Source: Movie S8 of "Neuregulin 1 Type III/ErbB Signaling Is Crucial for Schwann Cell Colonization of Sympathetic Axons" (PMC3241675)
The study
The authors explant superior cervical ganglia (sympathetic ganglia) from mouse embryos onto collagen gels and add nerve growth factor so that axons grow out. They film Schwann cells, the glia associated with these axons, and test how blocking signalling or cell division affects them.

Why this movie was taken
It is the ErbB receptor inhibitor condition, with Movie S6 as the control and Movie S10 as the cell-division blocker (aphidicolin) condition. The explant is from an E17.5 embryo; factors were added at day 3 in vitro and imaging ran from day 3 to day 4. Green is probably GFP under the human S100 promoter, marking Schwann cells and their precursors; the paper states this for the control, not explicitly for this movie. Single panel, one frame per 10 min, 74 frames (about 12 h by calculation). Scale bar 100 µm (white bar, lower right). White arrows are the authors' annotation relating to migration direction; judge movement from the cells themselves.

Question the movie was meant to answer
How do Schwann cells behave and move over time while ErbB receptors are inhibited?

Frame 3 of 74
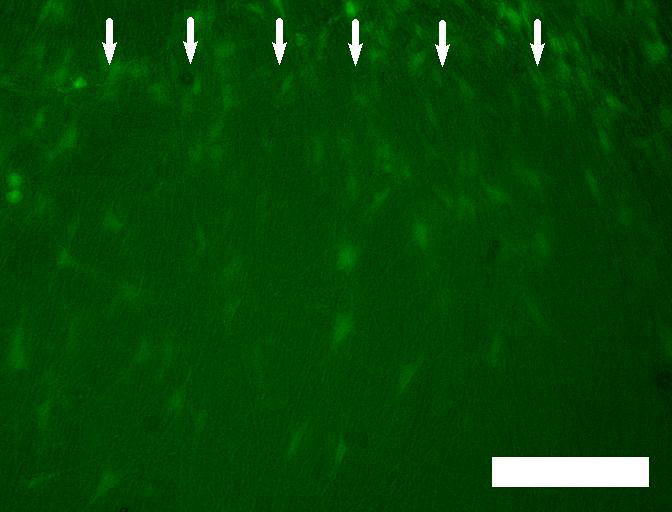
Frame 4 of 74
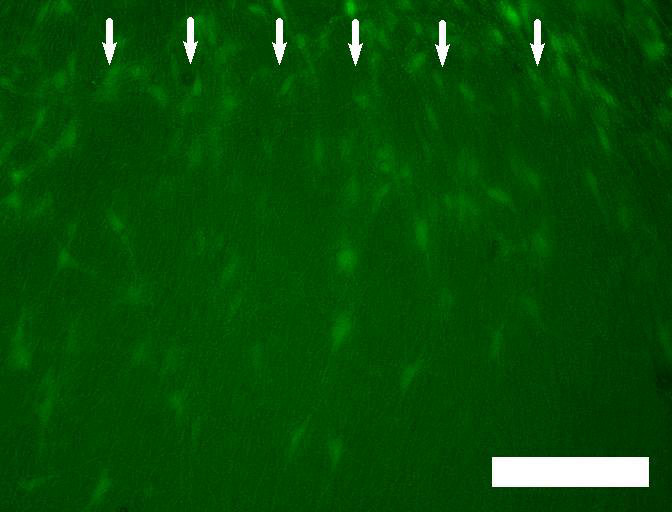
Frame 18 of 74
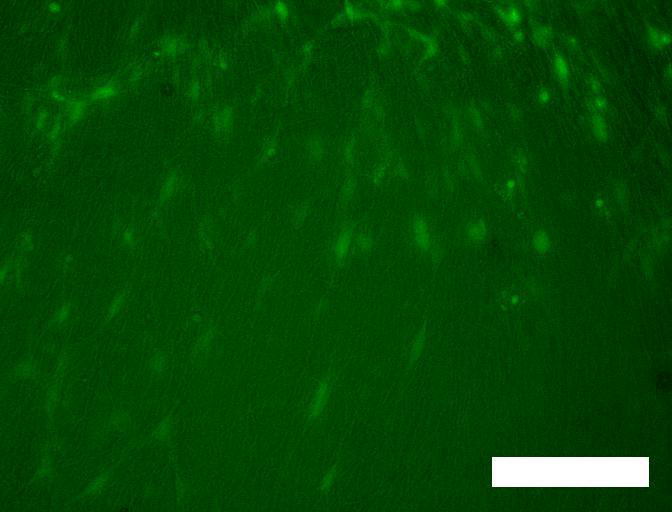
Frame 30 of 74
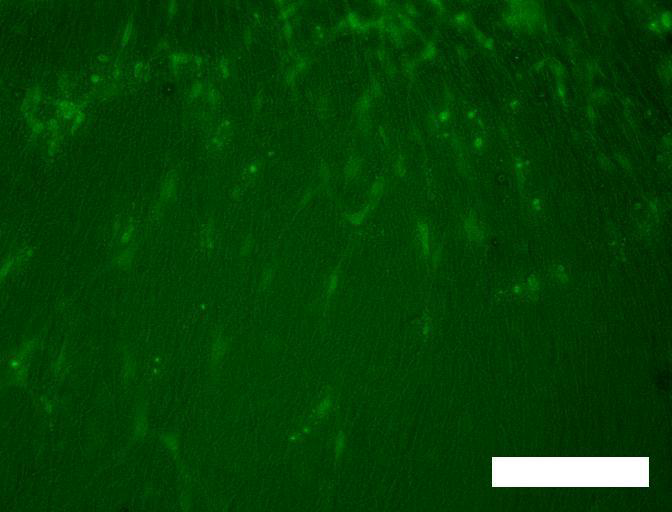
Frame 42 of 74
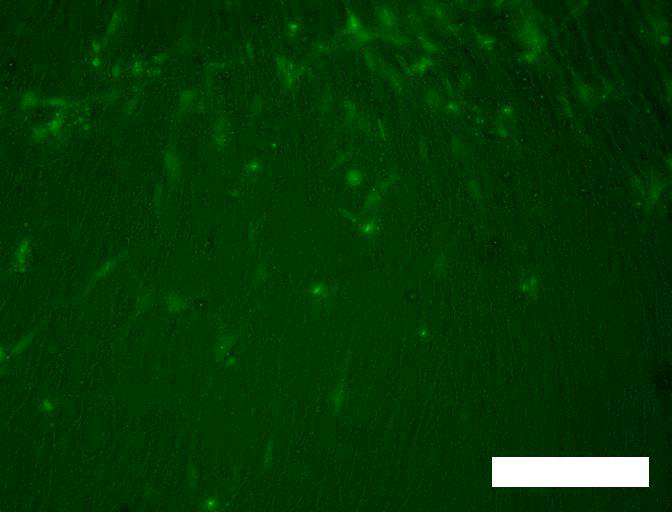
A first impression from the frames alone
Three neighbouring glia condense together within about 30 minutes. Seen: three soft ovals sit side by side at frame 23. At frame 26 three compact bright bodies with granules lie at nearly the same three positions, within roughly 20 µm of each other. Inference: death is locally synchronised, either because the cells are recent siblings at the same stage, share a failing axon contact, or pass a death signal between them. Independent loss of a survival factor would predict more scattered timing. Chance and a focus change remain possible.

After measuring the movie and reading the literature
Neighbouring glia die together, perhaps by chance
In one film, two or three neighbouring glial cells collapse within about 10-20 minutes while ErbB signalling is blocked, but it happened at the peak of a general wave of cell death and one film cannot show whether neighbours truly die in step.

First, what could not be done. No other movie could test whether this repeats, no label identifies death, kinship or axon contact, and my scoring was by eye and not blinded. The cause is untested.

What is seen: Schwann-lineage cells in this ErbB-inhibitor movie lose their soft spindle shape and collapse into compact bright bodies with granules. At frames 21-23 three soft ovals lie within about 22 µm. At frame 24 one becomes a two-lobed bright body; at frame 25 two compact bodies are present and the third cell is brightening, becoming fully round around frames 28-30. There is no image shift, repeated frame or focus step. So the condensation is real, in one event of two or three cells. Whether the two right-hand bodies are two cells is open. Among 11 clear condensations elsewhere, 6 gave two or more bodies, but only 1 of those spread as far as this pair, and the lower body sits where the third oval was.

Is it synchrony or coincidence? Body onsets peak at frames 16-30, so the event falls at the height of a general wave. Such a tight triplet appeared in 10-20% of shuffles, and with visible fragments merged, close pairs were about as frequent as expected. That looks like chance. But the evidence is mixed. Fewer than half of the detected sites I inspected were clear deaths, which weakens those tests, and merging works against clustering. Unmerged onsets away from the ganglion edge did cluster at 12-25 pixels (p=0.002-0.004). A hand-confirmed list gives significant clustering when it includes the event that prompted the test, which is circular. Without it, clustering is absent at 25 and 40 µm (p=0.18, 0.34), present at 60 µm with a 10-minute lag (p=0.018, one trio at frame 29), and gone at 20 minutes (p=0.49). These were about 30 uncorrected tests.

Before the event I saw no division producing these cells, but they overlap and blur, so kinship is not excluded.

The source paper already reports increased, caspase-dependent TUNEL vesicles under this inhibitor. None of its five figures shows death timing. Correlated death of sister cells is known in drug-treated leukaemia cells.

My view, as inference: ordinary survival-signal loss with coincidental timing is most likely (about 65%), and local synchrony remains possible but unproven. A nuclear label, caspase reporter and blinded timing in several explants would decide.

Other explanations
1. B and C are fragments of one dying cell, so only two cells took part (about 40%; it overlaps the best explanation). For: the two-lobed intermediate and granule arc; 6 of 11 clear non-index condensations gave two or more bodies. Against: only 1 of those 6 spread as far as B-C (32 px; the other 5 were closer), and body C appears inside oval C's footprint. Brightness conservation depends on aperture (5117 vs 5279 or 8333), inconclusive.
2. True local synchrony: siblings, shared axon, or a passed signal (about 25% together). For: the hand-list results, the frame-29 trio, possible fourth body D. Against: it rests on two episodes and disappears at 2-frame lag. At frames 1-24 I saw no division producing A-C, but the cells blur and overlap around frames 9-17, so kinship and contact remain open. Causes untested: no lineage, axon or caspase label.
3. Focus change, about 2%: no sharpness step and the neighbouring body changes the opposite way.
4. Mitosis of B, about 3%: granules appear at once and no daughters are seen to respread. A probable division does occur elsewhere, at (353,177) frames 42-44, so mistaking one for the other is possible.

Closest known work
Nearest opened: PMC3241675, the same preparation with ErbB-inhibitor apoptosis by TUNEL; it gives no timing of individual deaths. PMC6303304 (opened, passages): time to death is correlated between sister leukaemia cells after vincristine; lineage was known there and is unknown here. What would be left as new is only local synchrony of glial death after ErbB block, which is not established here.
Search abstracts only, not opened: PMC4490561 (dying monocytes break into several apoptotic bodies), PMC3402439 (oxidative stress spreading through gap junctions). PMC3544780 (companion commentary) could not be opened.

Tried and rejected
My earlier reading that fragmentation alone explains the cluster: narrowed, because only 1 of 6 multi-body deaths spread as far as B-C. Spot counts per frame: contaminated by live cells and noise. The same detector as a control on S6/S10: not death-specific. Brightness conservation for B and C: aperture-dependent. Blinded scoring, lineage and a death marker: cannot be done with this material.

